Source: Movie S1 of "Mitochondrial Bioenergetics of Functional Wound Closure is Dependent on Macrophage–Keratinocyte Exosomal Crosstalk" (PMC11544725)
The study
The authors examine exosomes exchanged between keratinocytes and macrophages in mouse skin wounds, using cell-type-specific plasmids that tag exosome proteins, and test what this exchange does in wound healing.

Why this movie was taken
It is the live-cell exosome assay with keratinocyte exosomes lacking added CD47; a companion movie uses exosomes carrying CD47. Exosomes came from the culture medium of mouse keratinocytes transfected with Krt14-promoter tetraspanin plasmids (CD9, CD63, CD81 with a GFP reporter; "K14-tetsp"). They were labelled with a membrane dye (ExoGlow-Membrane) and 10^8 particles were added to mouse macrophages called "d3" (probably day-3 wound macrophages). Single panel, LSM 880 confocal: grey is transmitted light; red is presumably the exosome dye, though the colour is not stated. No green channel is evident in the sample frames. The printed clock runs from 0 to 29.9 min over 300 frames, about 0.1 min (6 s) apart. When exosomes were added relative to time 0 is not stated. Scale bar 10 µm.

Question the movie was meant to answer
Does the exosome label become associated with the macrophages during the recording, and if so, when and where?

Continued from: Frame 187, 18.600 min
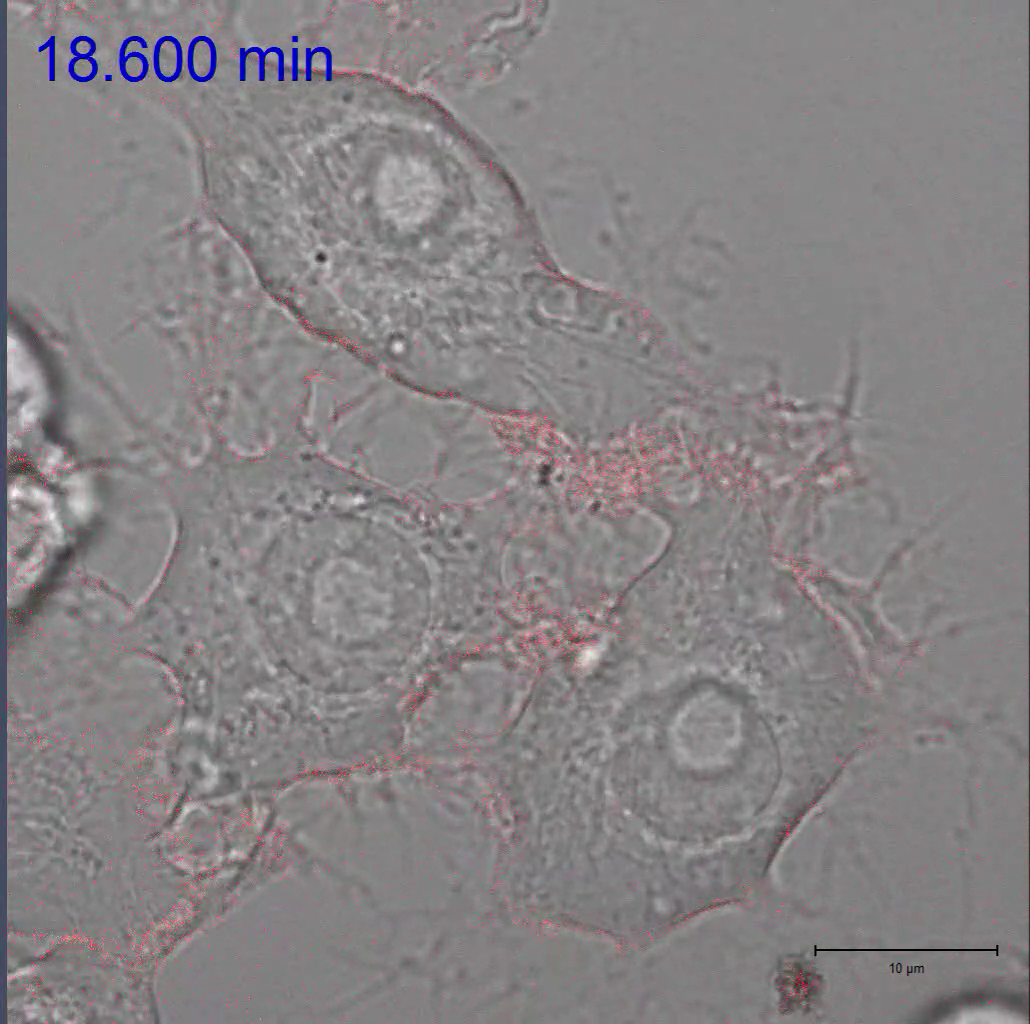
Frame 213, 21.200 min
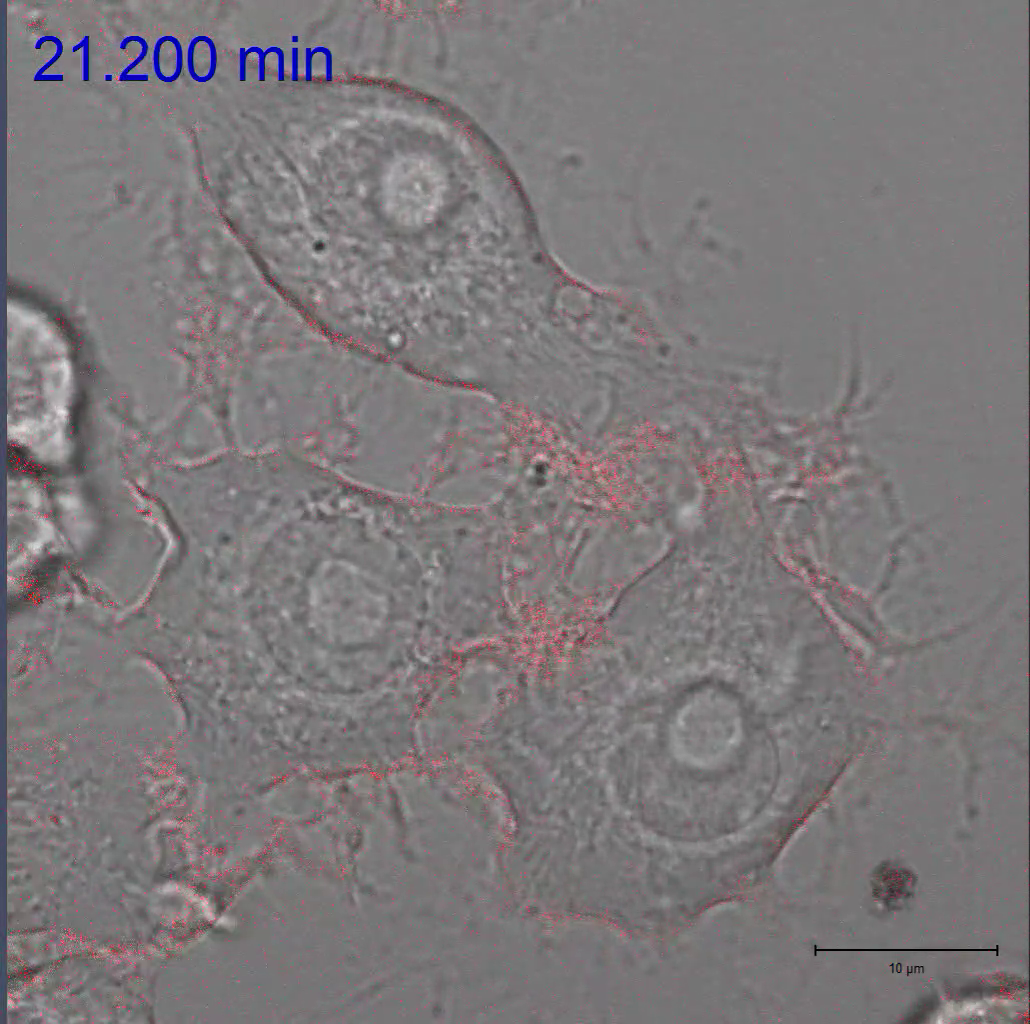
The macrophages keep dye at their contacts while remodelling the membrane around it, supporting lasting exosome association but not uptake. The three-way band levels off, and the patch between the vesicle-rich and lower cells still strengthens after its refractile body disappears by 19.5 min, so the label there does not depend on that body. Bound exosomes or transferred dye remain possible, and no labelled vesicles are seen moving inward.

The vesicle-rich cell reworks its smooth edge toward the rounded cell: a second arc crosses the gap at 19.5 min, folds crumple there by 20.8 min, and by 21.2 min the edge is thick and angular with dye along it. Actin-driven folding with changing adhesions probably explains this.

The upper cell keeps its flank compartment, which changes shape and by 21.2 min is a ring about 2 µm across just inside the margin. Its lumen holds no obvious dye, but faint label follows its wall from about 20 min. A macropinosome enclosed by labelled surface membrane would look like this, as would an infolded margin. The lower cell has a pale curved fold beside its nucleus from 20.8 min, perhaps a dorsal ruffle. The large dye-bearing clump wanders nearby, still uncaptured.

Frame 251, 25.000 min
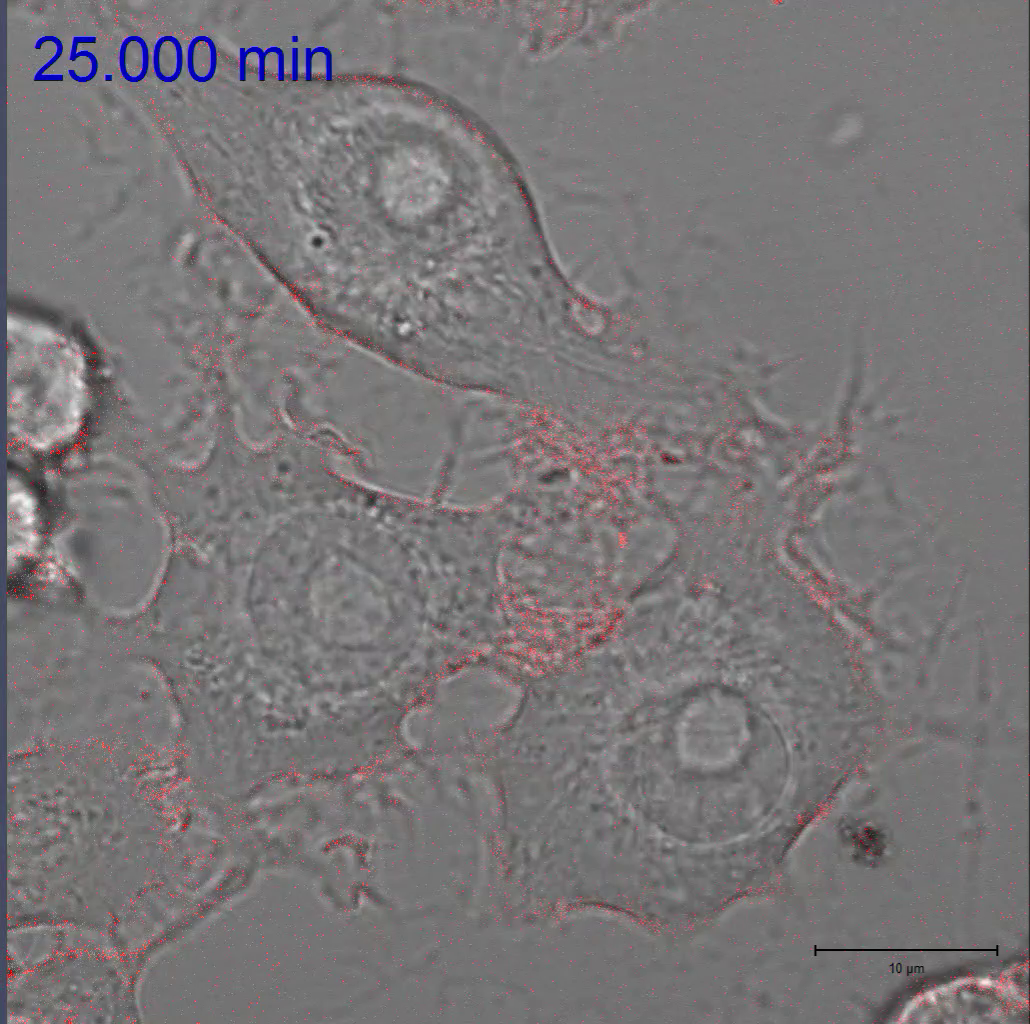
The macrophages keep dye at their contacts, and two small labelled structures now lie at cell edges. In the vesicle-rich cell, a ring about 1 µm across appears just inside the edge facing the rounded cell by 22.7 min; its rim carries dye, and by 25.0 min it is a crumpled, dye-edged tuft. It could be a small macropinosome, though a folded margin fits as well. A compact labelled particle under 1 µm across also sits at the three-way contact from about 24.3 min.

The upper cell's flank compartment widens to a long oval at 22.4 min, then shrinks to a knob about 2 µm across at the margin by 24.5 min, with dye outlining it. Label on its wall, in surface membrane or just beneath it, is clear, but inward transport is not.

An intensely labelled particle tumbles beyond the upper cell from 22.0 to 24.0 min without capture. It is rod-like, about 2.5 µm long, and similar unlabelled rods drift beside it. That shape raises the possibility of bacteria or debris, so not all label need be exosomal. The large clump reaches the lower cell's margin at 24.4 min, but lies about 2 µm away again by 25.0 min. The patch between the vesicle-rich and lower cells remains dense.

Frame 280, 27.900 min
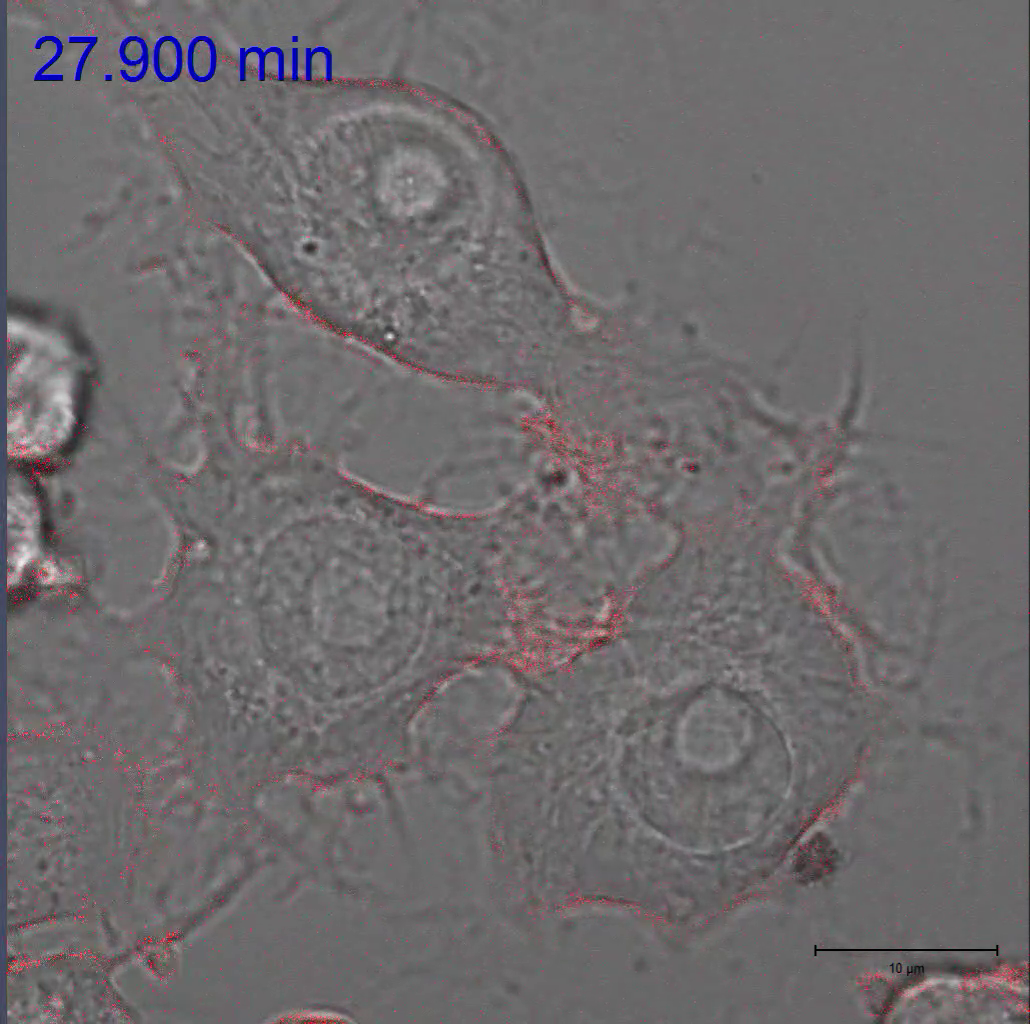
The lower macrophage now appears to catch its first large labelled particle. The dye-bearing clump returns about 2–3 µm to the cell's outer margin by 25.3 min, then stays within about 1 µm of one spot through 27.9 min. Stopping after minutes of drifting favours adhesion, probably through surface receptors, although resting on the substrate beside the cell is possible. The clump stays outside the cell outline and no membrane visibly wraps it, so this is candidate binding, not engulfment. At about 2.5 µm it is an aggregate, and its capture need not represent single exosomes.

The vesicle-rich cell keeps the small dye-edged tuft just inside its edge facing the rounded cell, and it becomes a compact body about 1 µm across. Minutes of persistence make it the best candidate for internalised label, but it stays attached to the margin. The same cell raises curled folds into the gap below the upper cell by 26.0 min. They form a dye-edged loop about 3 µm across at 26.9 min, which is gone by 27.4 min without a vesicle moving inward, favouring ruffle collapse.

Dye persists at both contact patches. The compact labelled particle stays at the three-way contact, as does a larger, older dark body on the vesicle-rich cell's side. A rounded cell beyond the lower cell pushes out a dye-edged ruffle from 27.7 min.

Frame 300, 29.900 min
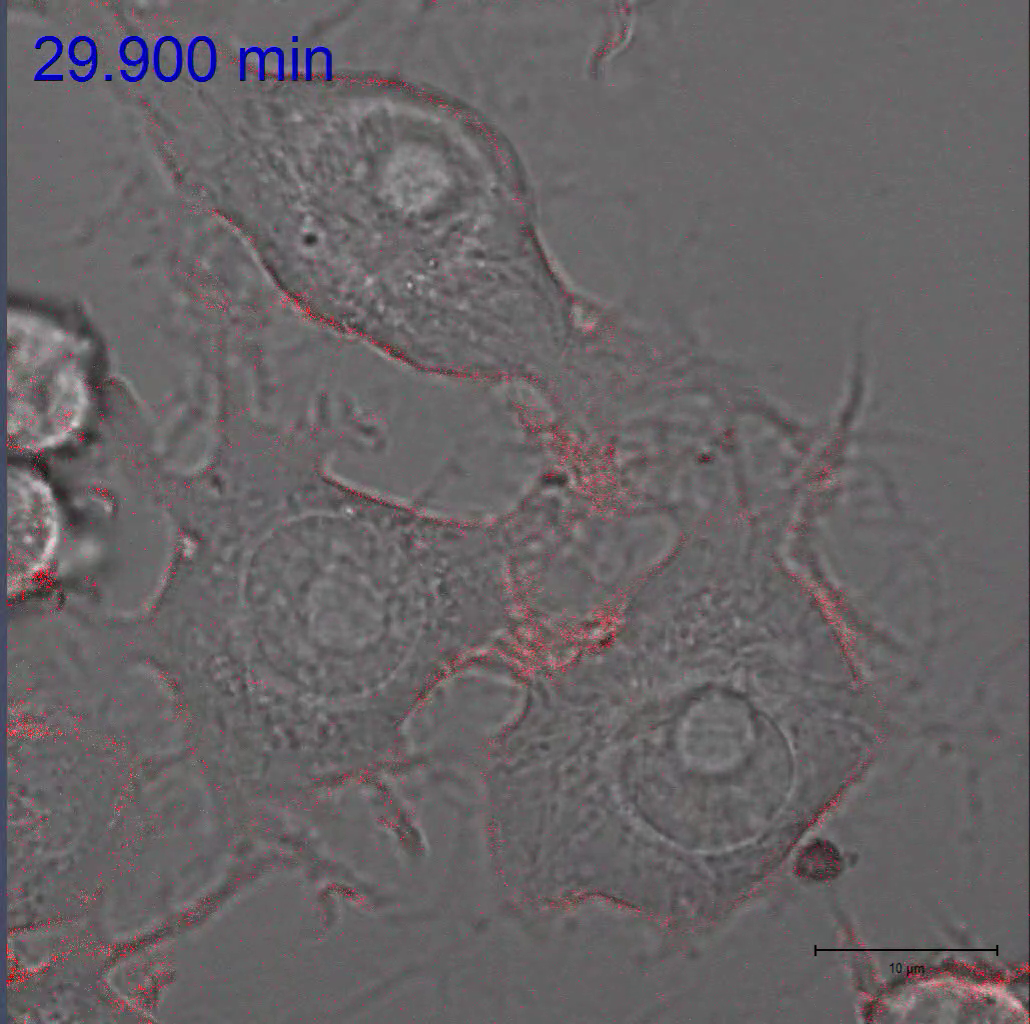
The macrophages end the recording with dye held at their contacts and margins, but without demonstrated uptake. The lower cell keeps the large labelled clump at its outer margin for a further 2 min, which strengthens the case for adhesion, yet no membrane visibly wraps it. The rounded cell beyond now reaches toward that clump. It raises dye-edged sheets from about 28.9 min, and from 29.5 min a labelled process extends about 6 µm, ending within about 1 µm of the clump at 29.9 min. Macrophages can catch particles with filopodia; whether this process is directed at the clump is a guess, and contact is not resolved.

Label persists at both contact patches, although the three-way band has weakened by about a quarter since 20–22 min, perhaps through remodelling, focus or bleaching. Between the vesicle-rich and lower cells it follows the lower rim of a membrane-lined gap about 8 µm long. The vesicle-rich cell still holds its dye-edged body, about 1 µm across, at the edge facing the rounded cells, without moving it inward. A neighbouring cell, which has gained dye slowly, shows denser specks over its upper part from about 29.2 min; surface folds, focus or uptake could explain this.

The vesicle-rich cell raises new curled folds into the gap below the upper cell from 29.6 min, so ruffling remains active.

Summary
Wound macrophages sample their surroundings with actin-rich ruffles and fine processes, while receptors, endocytosis and phagocytosis can capture exosomes. Here three attached macrophages start with almost no dye above noise (0.0 min). They stay anchored but reshape constantly: ruffles build at their three-way contact by 4.9–6.8 min, then along the vesicle-rich cell's margin facing the rounded cell (8.2–10.0 min). Ruffles turn over within tens of seconds, as expected for rapid actin assembly and disassembly.

Dye appears along the contacts from about 4 min and climbs through all this remodelling until about 20 min, tracing free margins too. The upper cell forms a possible macropinosome by 14.8 min; a compartment persists at that place, changes shape and gains a dye-edged wall, but stays beside the margin. A large labelled clump stays beside the lower cell from 25.3 min, and a rounded cell extends a labelled process toward it by 29.9 min. At the end dye still marks mainly contacts and edges.

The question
The movie answers this partly. Dye does become associated with the macrophages: negligible at 0.0 min, detectable at contacts by 4–5 min, about five times the substrate level at 10 min, and highest at roughly 20–22 min. The three-way band then falls by about a quarter by the end, while the patch between the vesicle-rich and lower cells falls less. Bleed-through is unlikely, because equally sharp folds carry no dye early on.

Uptake is not shown. No labelled vesicle is followed inward; the best candidates, a 1 µm dye-edged body in the vesicle-rich cell and the upper cell's compartment, remain at the margin. Bound exosomes and dye transferred into membrane look alike, and lipophilic dyes can reach cells without exosomes, carried by proteins or lipoproteins (PMC5699187). The unknown addition time prevents measuring delay. In the companion movie with added CD47, ruffling cells develop no comparable dye outlines. That fits reduced association, but one field each with unverified matching settings cannot establish a CD47 effect.

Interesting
1. Dye favours contacts and margins over cell interiors. Contacts may concentrate exosome receptors, or stacked membrane may simply hold more dye. I am confident of the pattern, not its cause. Dye-only controls, z-stacks, surface quenching and a tetraspanin–GFP signal could separate binding, dye transfer and uptake.

2. Ruffling and dye gain are only loosely linked. The upper cell's flank fold (13.9 min) and vacuole (14.8 min) carry little dye, and label outlines the compartment only later, clearly by 23–25 min. It may be a macropinosome held at the edge or a surface pocket. Confidence is low to moderate. Fluid-phase dextran with actin and membrane reporters would test this.

3. Some label is carried by large particles. The clump stays beside the lower cell from 25.3 to 29.9 min without visible wrapping, so it may be receptor-bound or stuck to the substrate. A labelled rod (22.0–24.0 min) drifts among unlabelled rods and could be a bacterium or debris. Membrane dyes can also form non-exosomal particles (PMC12087298). Longer 3D imaging, filtered exosomes and dye-only preparations would distinguish these.

